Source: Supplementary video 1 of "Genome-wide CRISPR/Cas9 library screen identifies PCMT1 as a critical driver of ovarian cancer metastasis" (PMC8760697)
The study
The authors ran a genome-wide CRISPR/Cas9 screen in the human ovarian cancer line SKOV3, picked out PCMT1, and tested what removing or overexpressing it does to cell behaviour, in culture and in mice.

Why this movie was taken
It is one of a pair comparing control and PCMT1-knockout SKOV3 cells. By file order this should be the knockout; the file caption and frames do not name the genotype, so this is not certain. Cells were transfected with EGFP-tagged paxillin (green), a marker of focal adhesions, and filmed live on glass at 37 °C and 5% CO2. Single panel with a grid and box overlay. The printed clock runs from 0 to 4 h; the paper states one image every 5 min, but this file has about 25 frames, so about 10 min per frame. Scale bar 20 µm.

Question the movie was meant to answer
How do the paxillin-marked adhesions and the position of the cells behave over 4 h?

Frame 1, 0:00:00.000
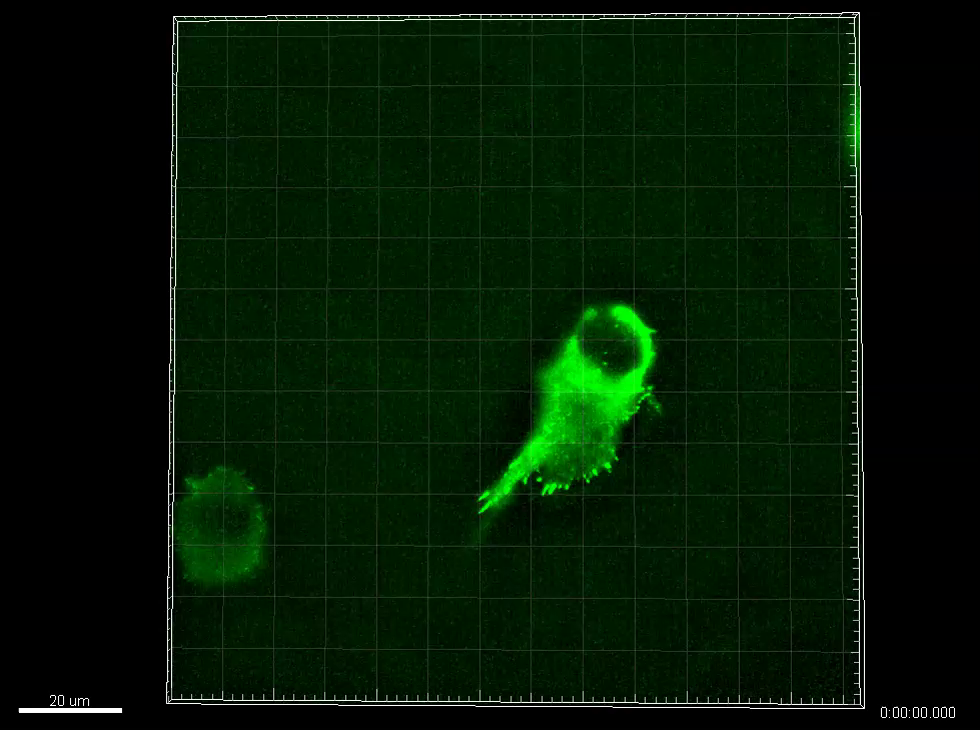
Focal adhesions are the points where a crawling cell grips its substrate: integrins bind matrix outside, while paxillin, an adaptor recruited to their inner face, gathers kinases such as FAK and partners linking the site to actin. In migrating cells generally, small adhesions form under an advancing edge, then either disassemble or mature under actomyosin tension, and rear adhesions must release for the body to advance. The movie follows this cycle through EGFP-paxillin, probably in SKOV3 cells lacking PCMT1, an enzyme that repairs damaged aspartyl residues in proteins; without the control, no effect of its loss can be read here.

At the start, the brighter cell is attached and polarized, about 50 µm long. Paxillin concentrates in short, outward-pointing streaks along a broad, fan-like margin and in a forked pair at the tip of a narrow process, as expected where actin bundles pull on anchored sites. The diffuse signal around the thicker body is mostly unbound cytoplasmic paxillin, and the round void at the opposite end is probably the nucleus, though a large vacuole is possible. The dimmer neighbour is compact, with small peripheral spots, and probably expresses less of the reporter. The broad margin looks like a leading edge and the process like a tail or second protrusion, but one frame cannot show direction.

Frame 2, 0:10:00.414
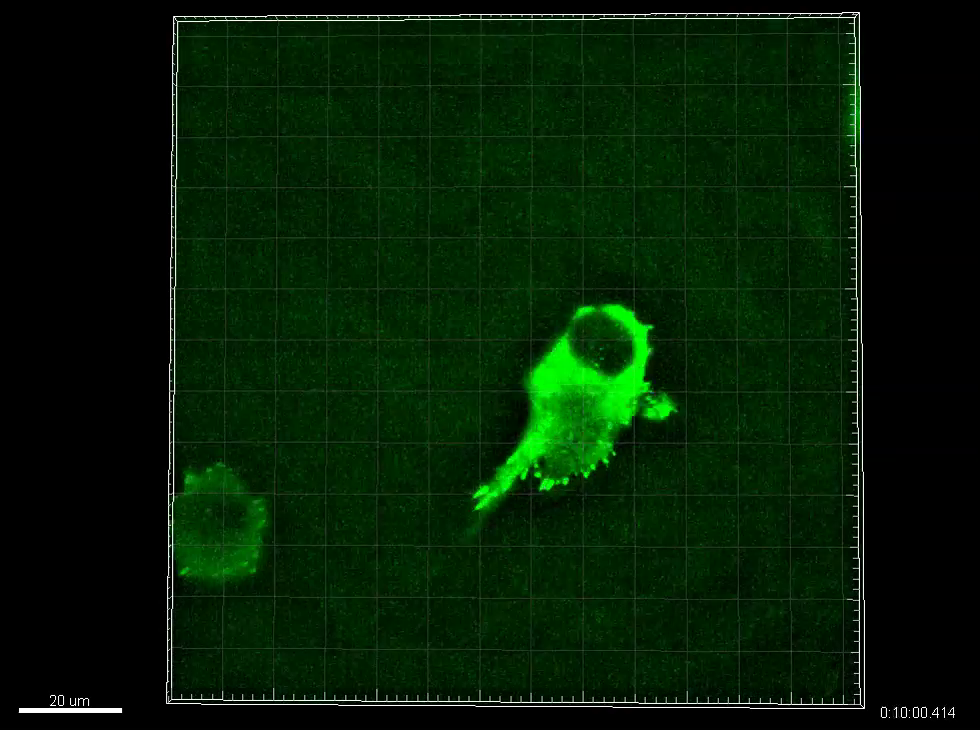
The brighter cell is building a new protrusion from its flank, just beside the nuclear end, while its older anchor sites hold. A faint, spotted extension there has become a compact, paxillin-rich lobe reaching about 3 µm farther out. Actin polymerization probably pushes the membrane outward as new integrin contacts recruit paxillin beneath it, though this signal does not separate adhesions from cytoplasm filling the lobe. The whole cell and the background also look brighter, so the gain in intensity alone is weak evidence of recruitment; the growth in area is firmer.

The streaks along the broad margin and the forked tip stay within about 1 µm of where they were, so that margin has not advanced, which weakens my reading of it as a leading edge. The cell body has barely moved either. The dimmer neighbour becomes more angular, with clearer paxillin spots at its corners, probably as tension concentrates at those adhesions, although a slight focus change could contribute.

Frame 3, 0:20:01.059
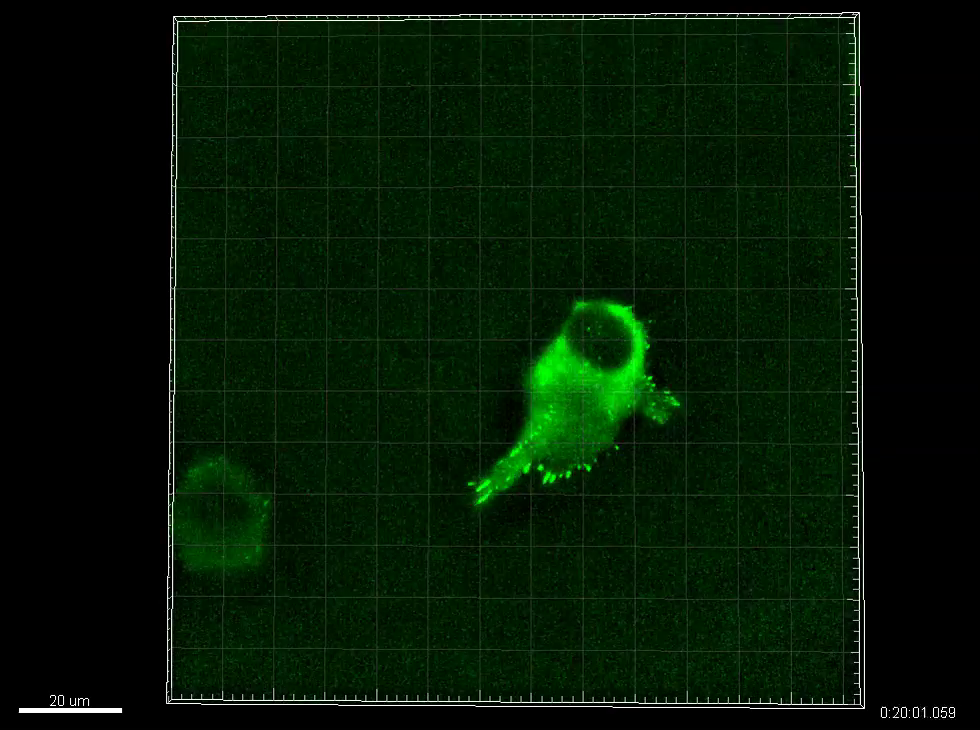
The brighter cell is keeping its main grips while remodelling individual adhesions, and it still has not moved on. The flank lobe now resolves into separate paxillin spots at its outer edge and base, with weaker signal between them. That supports real integrin contacts under a thin protrusion rather than only cytoplasm filling it, although the overall dimming also makes spots easier to pick out. Its reach has hardly increased, so the new contacts are probably stabilizing it.

On the side of the broad margin facing the lobe, several paxillin spots have gone, leaving one isolated at the edge, which suggests local disassembly. The margin's larger streaks and the forked tip persist, and a small spot appears beside the fork, perhaps a new contact. Both cells shift about 1 µm the same way, so this is probably stage drift, not migration.

The neighbour's corner spots have mostly faded as it blurs and looks rounder, so my earlier tension reading was probably a focus effect.

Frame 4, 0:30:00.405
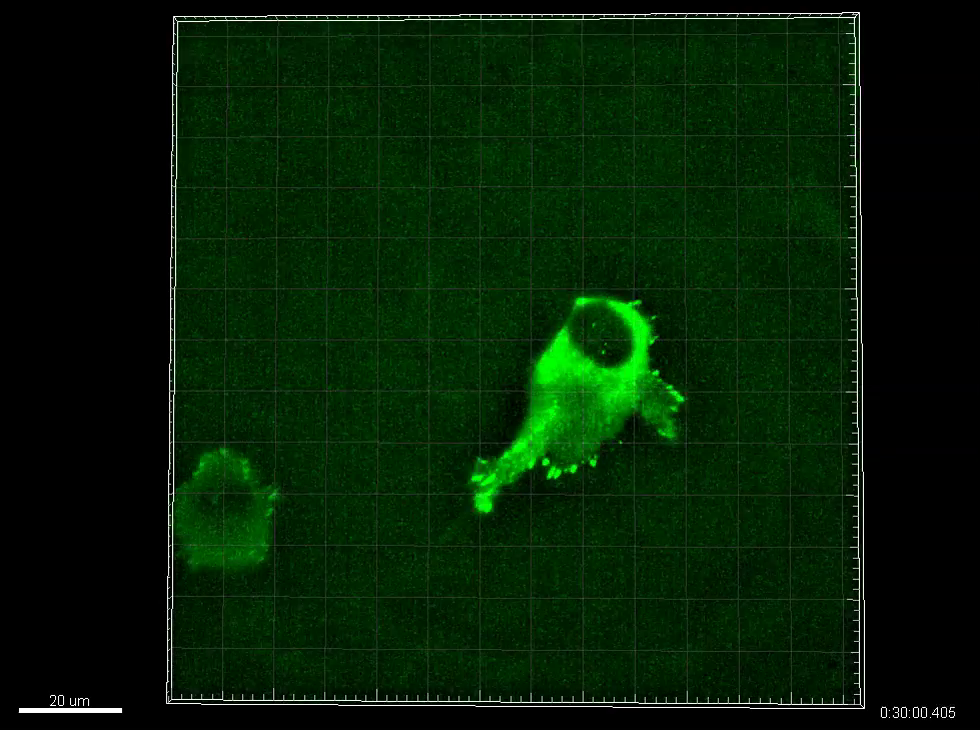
The brighter cell is extending in several directions at once while its main grips hold. The flank lobe broadens into a fan: its lower corner reaches about 4 µm farther, and paxillin lines up in short streaks along its other side and at its tip. This is probably actin-driven protrusion with young adhesions organizing under tension, so the lobe had not settled as I suggested.

The narrow process is remodelling too. The spot beside its fork now belongs to a small side extension with several spots, supporting a new contact, while one tine ends in a rounded bulb reaching about 2 µm farther. Smooth, bright signal there could be cytoplasm filling a thick tip rather than a larger adhesion.

Short outward streaks stand out around the nuclear end, while the broad margin keeps its large adhesions. Measured against these fixed sites, the nuclear void has crept nearly 3 µm away from the lobe side since the start, in steps of about 1 µm, so the cell contents may be shifting slowly over grips that stay put. The neighbour's edge spots reappear, but given their earlier fading, focus may again contribute.

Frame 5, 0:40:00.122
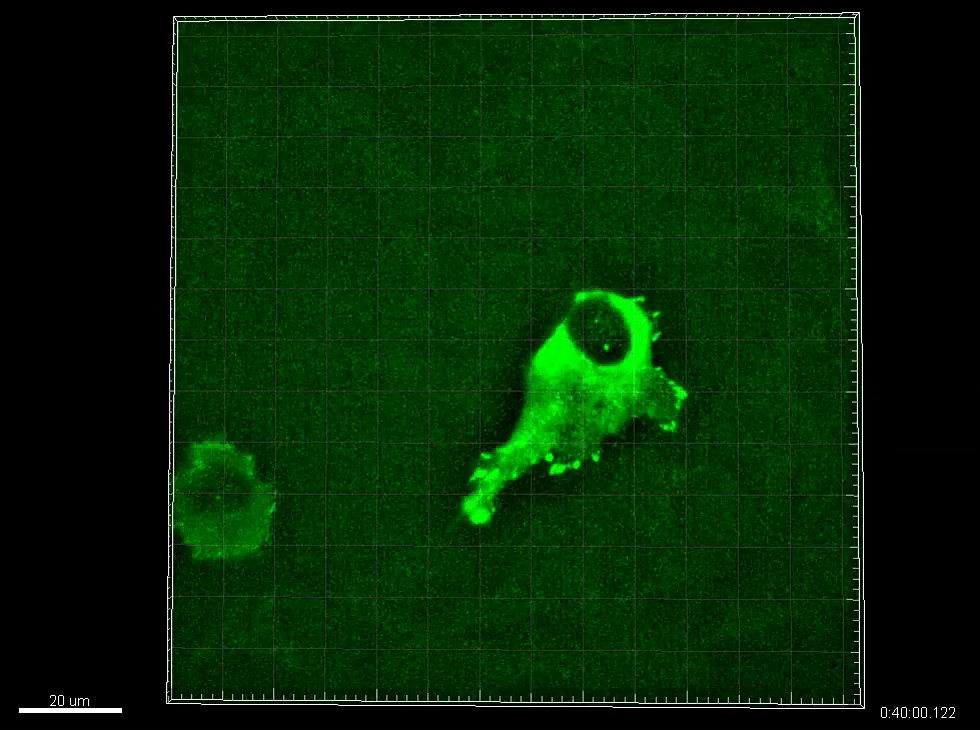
The brighter cell is lengthening its narrow process while its established grips hold, so it stretches rather than travels. The process tip reaches about 2 to 3 µm farther and swells into a wide bulb. The broad margin's adhesions, the nuclear end and the neighbour all shift about 1 to 2 µm the opposite way, which is probably drift, so the extension is real. This strengthens the reading of the process as an active protrusion rather than a passive tail. The smooth bulb is probably thick cytoplasm pushed forward, with separate paxillin streaks persisting behind it.

The flank lobe has stopped advancing. Its paxillin gathers into a brighter cluster at the outer corner, while the lower corner draws back slightly, suggesting that some contacts are being reinforced as others turn over.

The isolated spot between lobe and broad margin has gone, supporting local disassembly there, whereas the margin's large adhesions have now held for 40 min. The neighbour changes outline slightly without clear independent movement.

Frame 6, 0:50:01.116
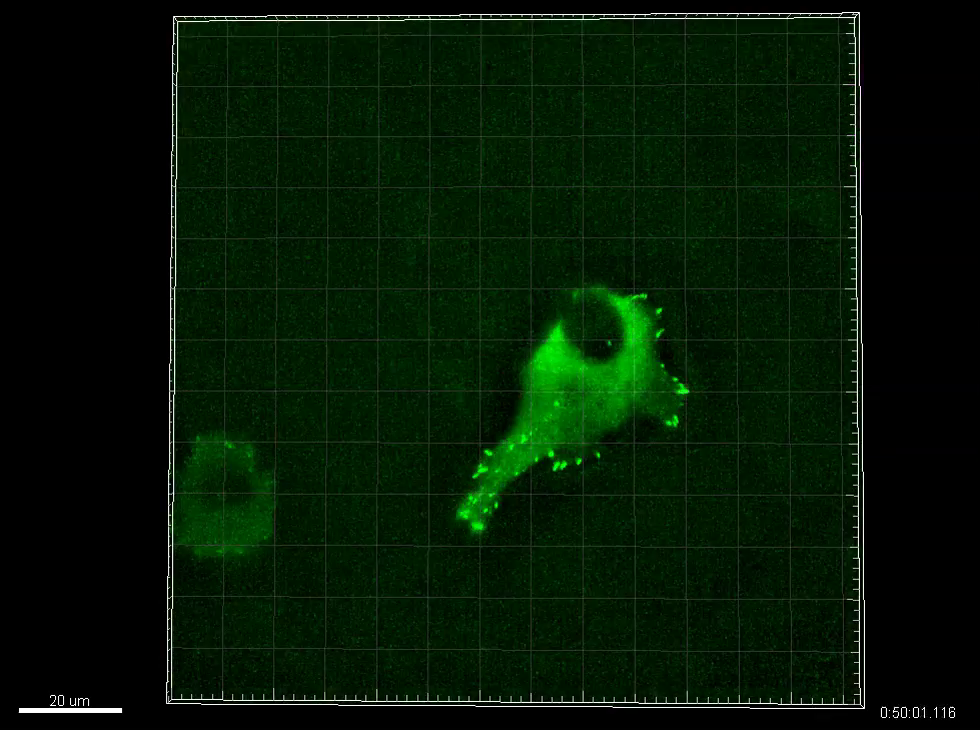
The brighter cell keeps lengthening its narrow process, probably anchoring it as it grows, and its body is now clearly shifting over the held grips. The tip reaches about 2 µm farther, while adhesions along the process sides, broad margin and flank lobe hold within about 1 µm. What looked like a smooth bulb now resolves into several small paxillin clusters, and more dots line the process back into the cell body. These are probably young integrin contacts that could let actin push the tip forward instead of slipping. The image is dimmer and the body looks hazier, so a focal plane nearer the glass may be revealing contacts that already existed. My earlier reading of the bulb as mostly thick cytoplasm was therefore too strong.

The flank lobe keeps its two adhesion clusters without advancing, and streaks at the nuclear end still hold. Relative to these anchors the nuclear void moves another 1 to 2 µm away from the lobe, about 5 µm in all since the start, and the smooth flank on the far side has spread several micrometres the same way. That steady, one-directional shift is too large for refocusing alone, and it occurs where no clear peripheral adhesions are visible. The neighbour shows no independent movement.

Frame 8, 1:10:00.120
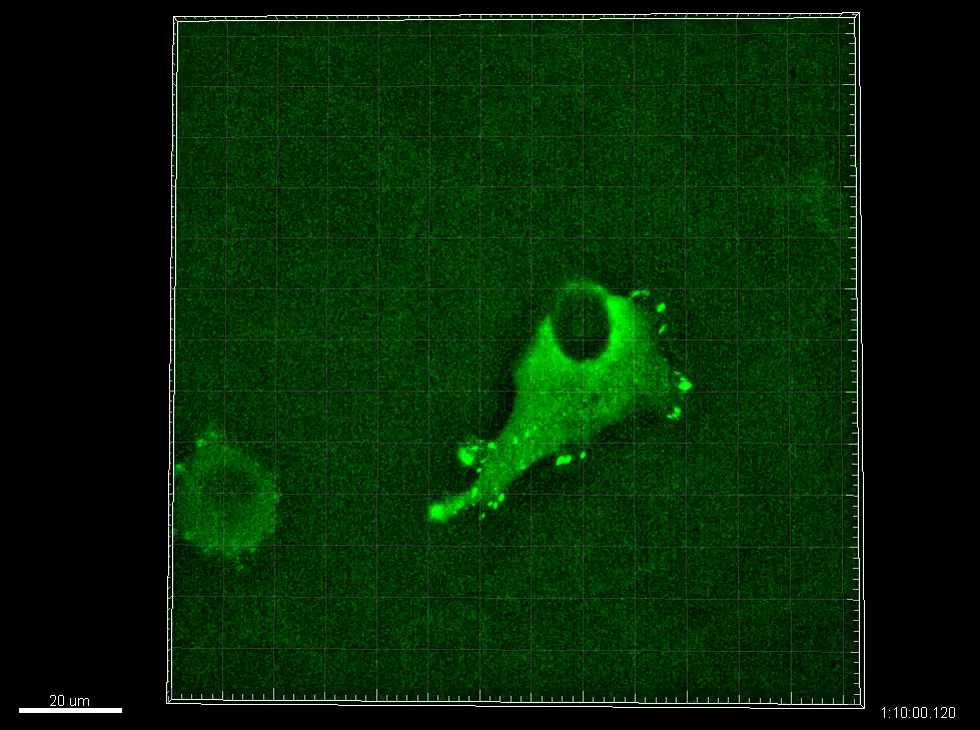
The brighter cell is steering its narrow process by advancing one branch and withdrawing another, while its body continues to slide over the older grips. The fork tine facing the neighbour grows about 5 to 6 µm into a slim arm with a bright, rounded tip, while the other tine shortens, leaving small paxillin spots near its base. The side extension also pushes out about 4 µm to a swollen end. Actin-driven protrusion is probably concentrating in these two branches, though the smooth ends could hold cytoplasm as well as adhesions.

The flank-lobe clusters and streaks near the nuclear end hold, apart from a shared shift of about 1 µm that is probably drift. At the broad margin, the main cluster persists while the outermost small spot fades away, suggesting disassembly. The nuclear void moves about 3 µm farther from the lobe relative to these anchors, and the smooth flank on the far side advances 1 to 2 µm with it. The cell is therefore repositioning its nuclear region without first releasing its lobe and nuclear-end grips, probably by thinning over them. The neighbour gains small, spotted edge projections without clear displacement, perhaps partly through refocusing.

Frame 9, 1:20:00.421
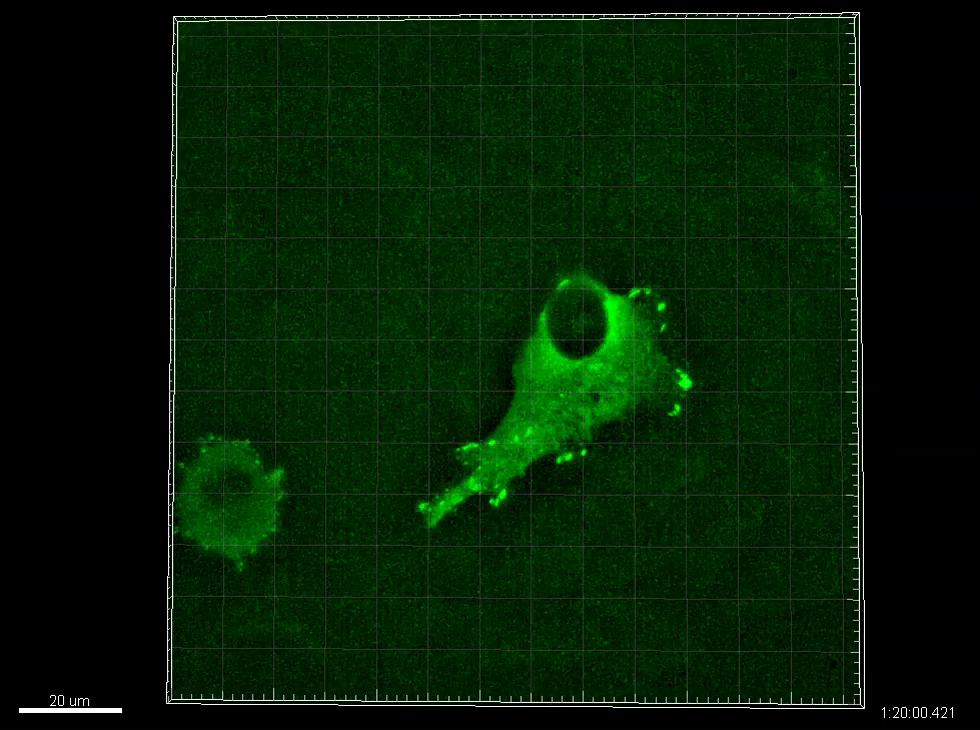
The brighter cell is flattening and gripping with the two branches it has been pushing out. The slim arm advances another 2 to 3 µm, and its rounded tip opens into a small fork with paxillin at both corners. The side extension loses its swollen end and becomes a thin flap edged with short streaks, barely farther out. Thick tips have probably spread onto the glass, where integrin contacts can take up actin-generated tension, though a sharper, lower focal plane may contribute.

The shortened tine loses its outermost spot while paxillin nearer its base gathers into one elongated cluster, suggesting that contact turnover and reinforcement continue side by side.

The flank lobe, broad margin and nearby nuclear-end streaks hold within about 1 µm. The nuclear void looks wider and moves about 1 µm farther from the lobe, bringing its shift relative to the anchors to about 9 µm in 80 min. A short bright streak at its far edge could be a new contact on the side it is moving toward. Refocusing may widen the void, but cannot account for the accumulated movement. The neighbour's clearer edge spots outline its attachments without travel.

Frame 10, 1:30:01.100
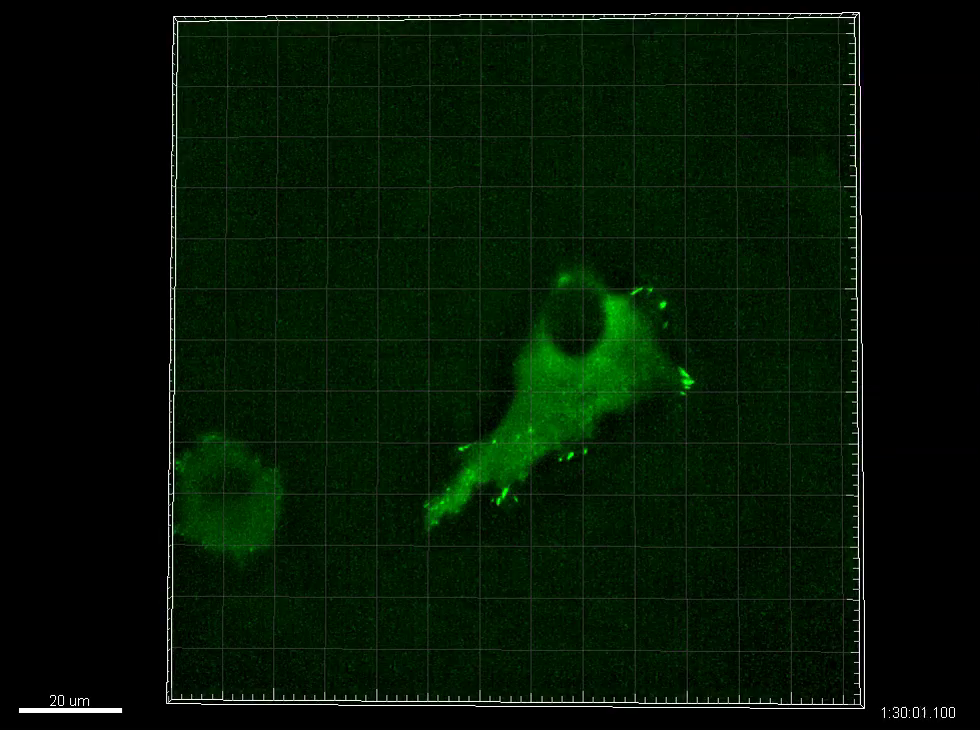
The brighter cell is releasing one of its grips while keeping the rest, so contact turnover, not outgrowth, dominates this interval. The paxillin cluster at the flank lobe's lower corner disappears while the neighbouring outer-corner cluster stays bright in place, resolving into short, roughly parallel streaks. The whole image is dimmer, but loss of one bright cluster beside a persisting one is better explained by local disassembly. The cell edge there now tapers toward the surviving cluster, as expected if actomyosin tension is focused on fewer anchors.

The narrow process has stalled: the slim arm gains no length and looks thicker, its paxillin scattered in small dots rather than held at two corners. The thin side flap fades to about one streak, so it was probably a short-lived protrusion, though thin membrane is easily lost in a dimmer image.

The streak I called a possible new contact at the nuclear end is now a diffuse patch, weakening that reading. The nuclear void holds position, and the neighbour's edge spots fade again as it blurs, probably refocusing.

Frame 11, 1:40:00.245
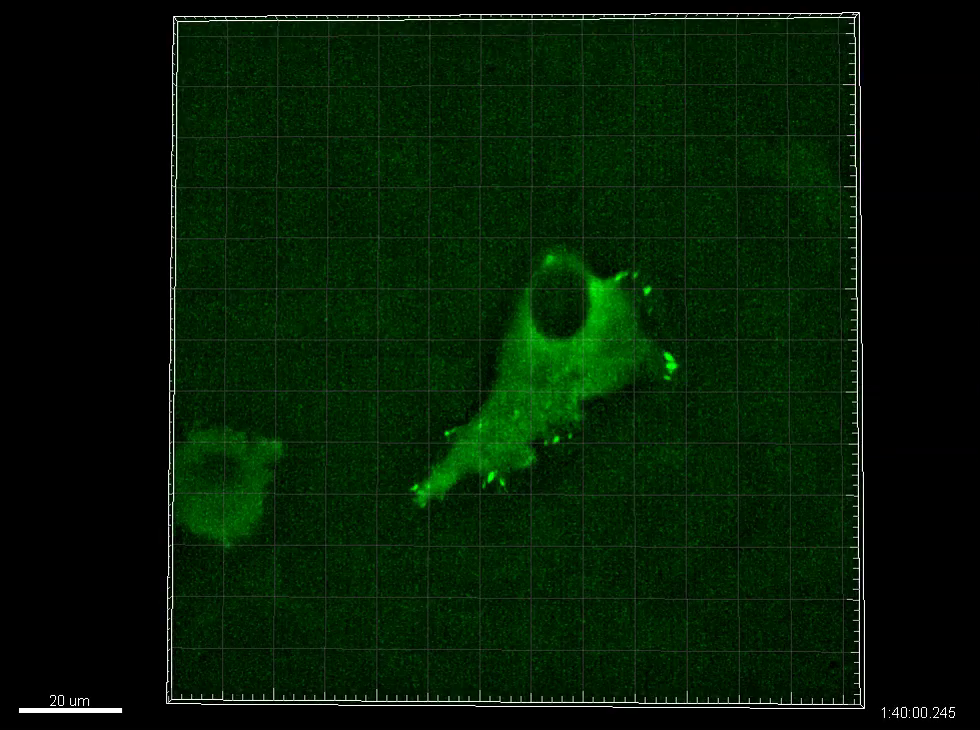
The brighter cell holds its grips while pushing out a new bulge and consolidating adhesions, and its nuclear region has stopped shifting. Both cells and every anchor shift about 4 µm the same way, which independent crawling would hardly produce, so this is almost certainly stage drift. Relative to the anchors, the body edge between the adhesion cluster at the base of the process and the remaining broad-margin streaks extends about 4 µm as a blunt lobe. It lacks distinct paxillin spots, so cytoplasm has probably been driven in ahead of firm attachment.

The process stays stalled: its scattered dots fade, paxillin is concentrated at the tip, and one tip corner draws back 2 to 3 µm. Weak young contacts probably turned over while a few survived. At the flank lobe, the parallel streaks look thicker and partly merged, consistent with reinforcement under tension, though brightness and focus changes could contribute. The nuclear void keeps its place.

The neighbour extends a corner about 3 µm beyond the shared drift, probably a real protrusion, without obvious large adhesions.

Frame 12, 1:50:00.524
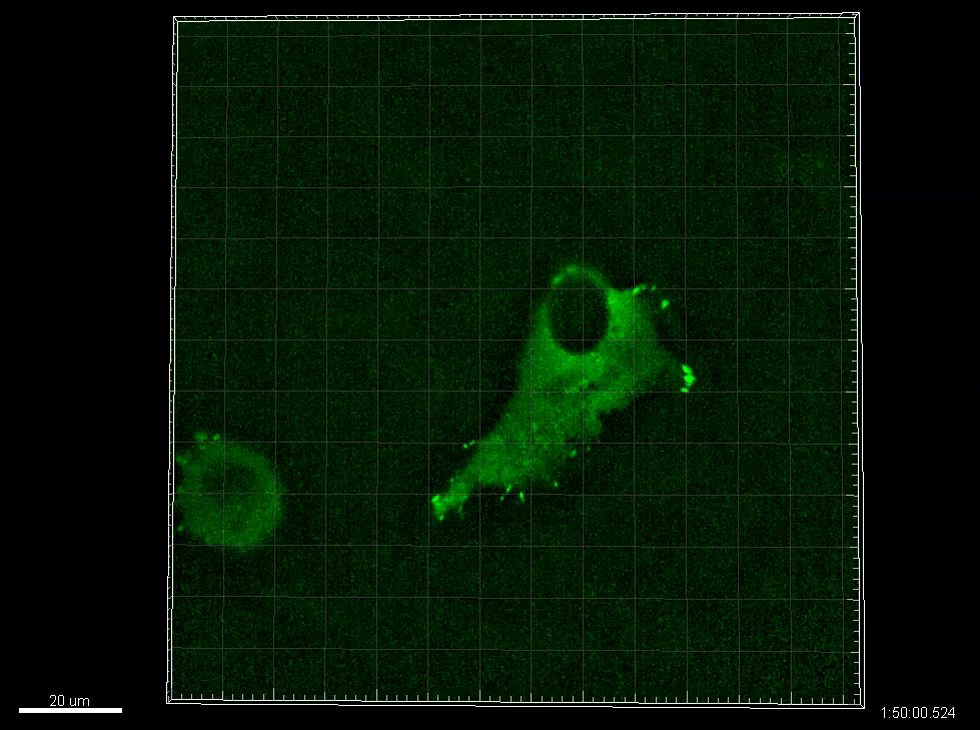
The brighter cell is trimming its grips along the edge between process and flank lobe while holding firm at the lobe itself, and its body stays in place. Both cells move about 4 µm back together, reversing the previous jump, which confirms that it was the stage, so I read everything relative to that drift. At the base of the process, the large adhesion assembled about an hour ago shrinks to a small streak beside a brighter neighbour. The last of the original broad-margin streaks weaken too. Flank-lobe and nuclear-end paxillin stays bright, so this is better explained by local disassembly, perhaps as tension falls there, than by dimming. The blunt lobe extended last time fades and draws back slightly, leaving a new paxillin spot near its edge, possibly a first attachment.

The process narrows without advancing while paxillin intensifies at its tip, suggesting reinforcement of that grip.

The neighbour withdraws its new corner by roughly 3 µm and rounds up, so that protrusion was short-lived. Paxillin spots now lie just outside the rounded body on the side away from the brighter cell, probably adhesions under thin membrane, though drift and refocusing help reveal them.

